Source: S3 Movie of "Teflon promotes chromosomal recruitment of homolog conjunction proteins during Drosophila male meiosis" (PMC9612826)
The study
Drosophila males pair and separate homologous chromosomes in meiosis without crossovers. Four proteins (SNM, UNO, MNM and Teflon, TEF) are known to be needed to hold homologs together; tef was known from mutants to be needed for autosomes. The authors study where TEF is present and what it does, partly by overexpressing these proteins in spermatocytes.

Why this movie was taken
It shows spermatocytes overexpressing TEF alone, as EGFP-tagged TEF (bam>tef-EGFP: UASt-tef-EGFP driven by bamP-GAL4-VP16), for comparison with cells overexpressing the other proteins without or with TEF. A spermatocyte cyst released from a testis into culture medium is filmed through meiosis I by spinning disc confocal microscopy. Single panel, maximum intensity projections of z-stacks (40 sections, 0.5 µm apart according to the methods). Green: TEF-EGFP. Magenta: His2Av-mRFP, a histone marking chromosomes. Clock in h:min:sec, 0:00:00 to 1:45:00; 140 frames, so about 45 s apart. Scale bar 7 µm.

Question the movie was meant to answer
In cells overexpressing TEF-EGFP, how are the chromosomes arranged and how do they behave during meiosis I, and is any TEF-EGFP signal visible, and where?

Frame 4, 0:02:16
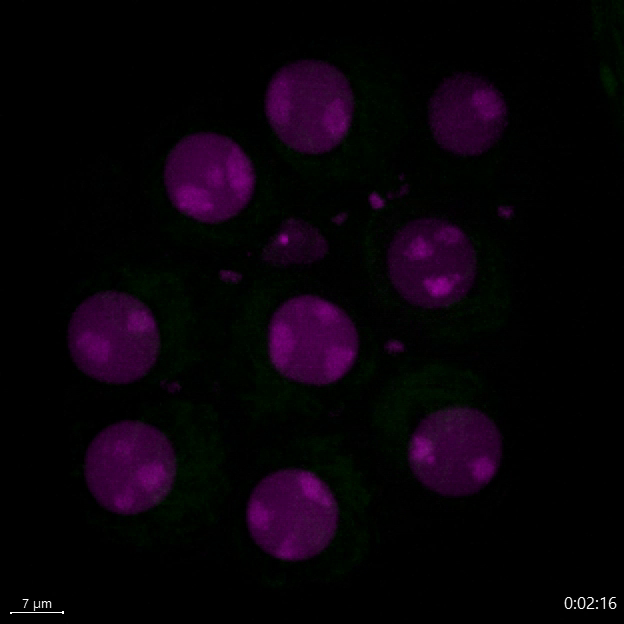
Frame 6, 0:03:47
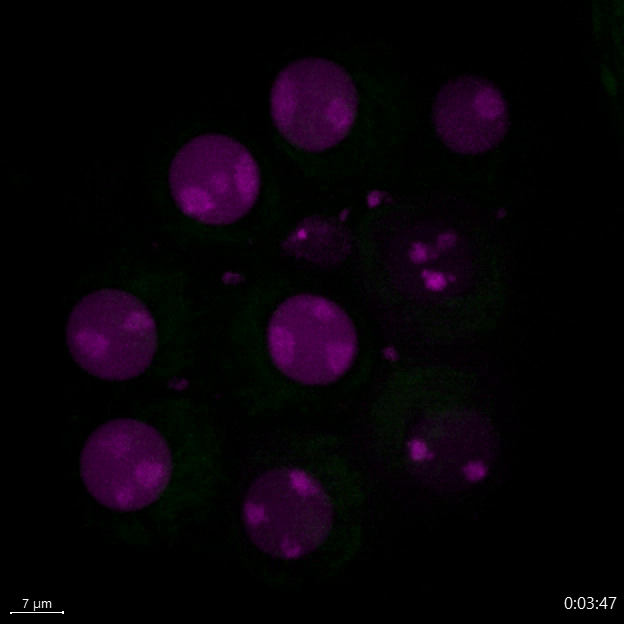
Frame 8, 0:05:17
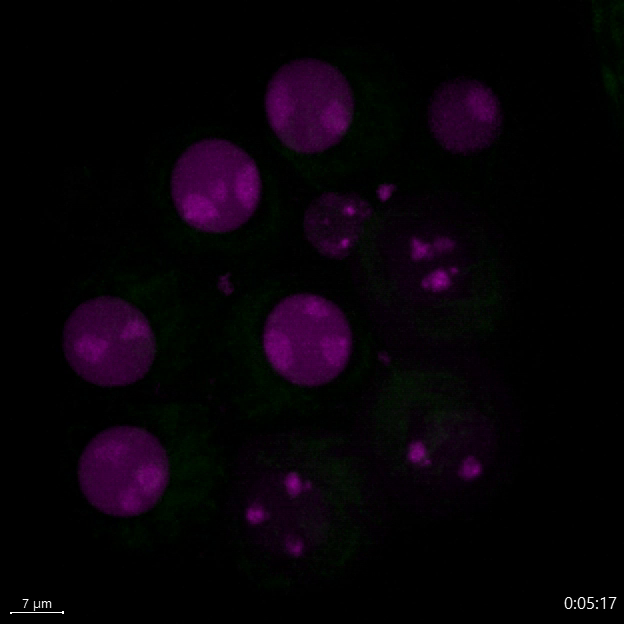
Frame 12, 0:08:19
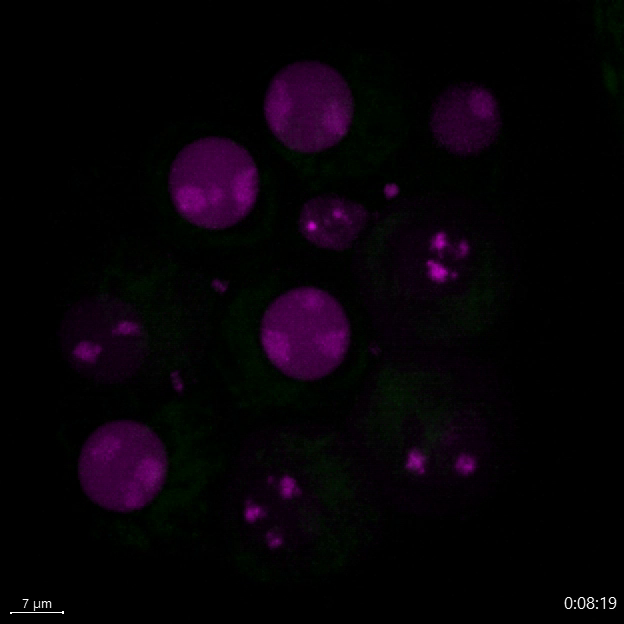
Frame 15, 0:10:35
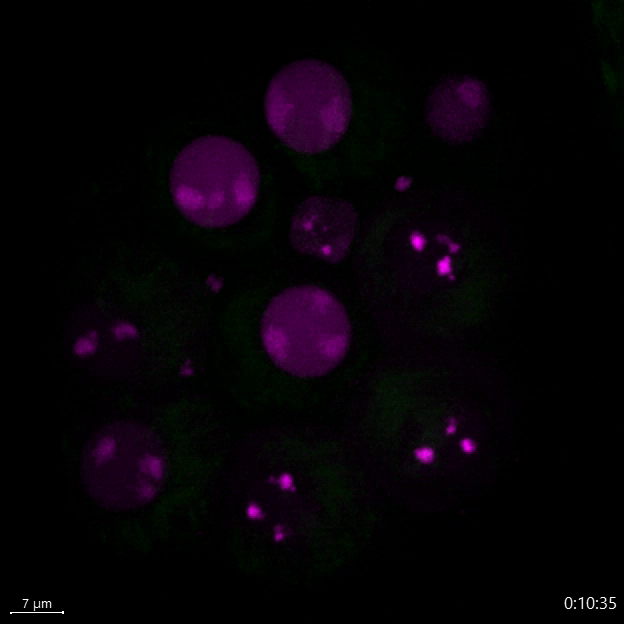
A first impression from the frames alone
Nuclear opening sweeps around the cyst rim instead of occurring in random order. Seen: loss of free His2Av-mRFP passes in rough clockwise order from the two lead cells to the bottom cell, the two left cells, the upper-left cell, and finally the upper-right and topmost cells. Each side has one neighbouring pair in swapped order. The last rim cells to open lie next to the first, and the central cell, which touches early and late cells, opens late. Spread by simple contact should run both ways and reach the centre early. Established: sister spermatocytes share cytoplasm through ring canals and a branched fusome. Inference: an entry signal may follow the ring-canal lineage or a cyst-wide gradient. Earlier notes judged adjacency only from the fourth cell, and the full set restores a spatial order of another kind. Nine cells in one cyst may still order this way by chance.

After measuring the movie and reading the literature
Neighbouring sperm precursors start meiosis at similar times
In one group of linked fly sperm precursor cells, nuclei opened over about eleven minutes in a roughly clockwise order, but neither of two other groups showed such a one-way sweep; in those two, cells lying close together did tend to open at similar times.

Spermatocytes in a fly cyst share cytoplasm through ring canals and enter meiosis I nearly together (established). The first reader saw nuclear opening pass clockwise round the cyst in S3. I timed the loss of diffuse histone signal in 9 of 9 visible nuclei. The order is as described: right, lower right and bottom at frames 4.6-6.2, left 11.1, lower left 14.7, then centre, upper left, upper right and top at 17.0-18.7. An anaphase proxy follows opening by 29-32 min in the eight nuclei measured, so bleaching and focus do not explain the offsets. The upper-right nucleus sits at the stack edge but opens at frames 18-20. Three pairs lie within one frame, so their order is not resolved.

Whether this is a sweep is another matter. The eight rim cells show 2 inversions of 21 for a one-way order, p about 0.011, but the pattern was picked after it was seen and the central cell left out. Most tests on all nine give p 0.05-0.14, and radial spread from the first cell fails (p 0.77). The nine are probably not the whole cyst: cysts have 16 cells, and an extra germ nucleus rises into view from frame 64.

The one-way order repeats in 0 of 2 other whole-field movies (S4 p 0.57, S5 p 0.11). S4 opens from bottom-left to top-right and fits a straight gradient (R2 0.88, p 0.001). S5 fits neither a gradient (p 0.05-0.10) nor two-way rim spread (p 0.69), though its neighbours are alike (p 0.009-0.024). So local similarity is significant in 2 of 3 cysts and marginal in S3. Pooled, the mean correlation is 0.41, p about 0.0001, and it holds without S3. This statistic was chosen after looking, and the cysts differ in genotype.

What is seen is local similarity of timing. Its cause is untested: nothing marks ring canals, fusome or Cdk1, and no cyst is wild type. A preparation gradient is possible, because late cells lie toward the top of the image in 3 of 3 movies. The first reader's argument against contact spread is weak, since touching cells need not share a ring canal (inference).

The source paper defines NEBD onset by the first nucleus to enter, so it implies the stagger, but reports no spatial order in the passages and figures viewed. The laboratory's earlier paper calls progression almost synchronous. Division waves are known in syncytial fly embryos (abstract). The next test is full-depth imaging of many wild-type cysts with a ring-canal marker, turning the dish to rule out a stage gradient.

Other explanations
1. One-way signal along a ring-canal chain round the rim (the first reader's inference). For: p about 0.011 in S3. Against: 0 of 2 other cysts; only part of the cyst is seen; lineage connections not visible. About 0.05.
2. Chance order in S3, whatever the other cysts do. For: most all-cell tests p 0.05-0.14. Against: the one-way score, and the S4 and S5 pattern. About 0.2.
3. Gradient imposed by the preparation or microscope (medium, temperature, light). For: late cells lie toward the top of the image in 3 of 3 movies (124, 63, 63 degrees). Against: three directions this close occur by chance about 9% of the time (my estimate); display rotation unknown; the gradient itself is significant in 1 of 3. About 0.12; it could also cause the local similarity.
4. Focus drift or bleaching. Against: sharp falls and a constant 29-32 min lag to anaphase in 8 cells. S4 and S5 do bleach, but the falls stand out from it. About 0.03.

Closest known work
Nearest opened paper: PMC5957430 (passages), the same imaging method; up to 16 linked spermatocytes progress 'almost synchronously' through both divisions. Same cells and near-synchrony; spatial order is not analysed in the passages read. Left as new: only that near cells share entry timing, in 2 of 3 cysts.
PMC9949678 (passages opened): fusome and ring-canal trees of fly cysts, with variable topology in males; no meiotic entry timing in the passages read.
PMC7072204 and PMC10670764 (passages opened): Cyclin B and Cdk1 control of meiotic entry; cysts called synchronous.
PMC3616919 (abstract only): divisions in syncytial fly embryos pass in waves from the poles; same kind of ordering, different tissue.
PMC6070716 (abstract only): somatic ERK and spermatogonial synchrony.
PMC5577909 (abstract only): connected germ cells share a death signal.
Ten searches found no paper on spatial order of meiotic entry within a spermatocyte cyst; older or closed literature was not reachable.

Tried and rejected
- S3 radial spread from the first cell: r 0.19, p 0.77; the same measure finds r 0.94 in S4, so it can detect spread.
- Centre-to-edge order: none in S3 or S4; S5 p 0.10-0.20.
- First three S3 cells as a tight cluster: 21% of triples are as compact.
- Six later S3 cells as a planar gradient: p 0.18.
- Two-way rim spread: S3 p 0.06, S4 p 0.07, S5 p 0.69.
- Sister-pair synchrony: three adjacent S3 pairs open within a frame, but in S4 so do cells 327 px apart.
- A check prints 'um/min', but those values are px per frame.

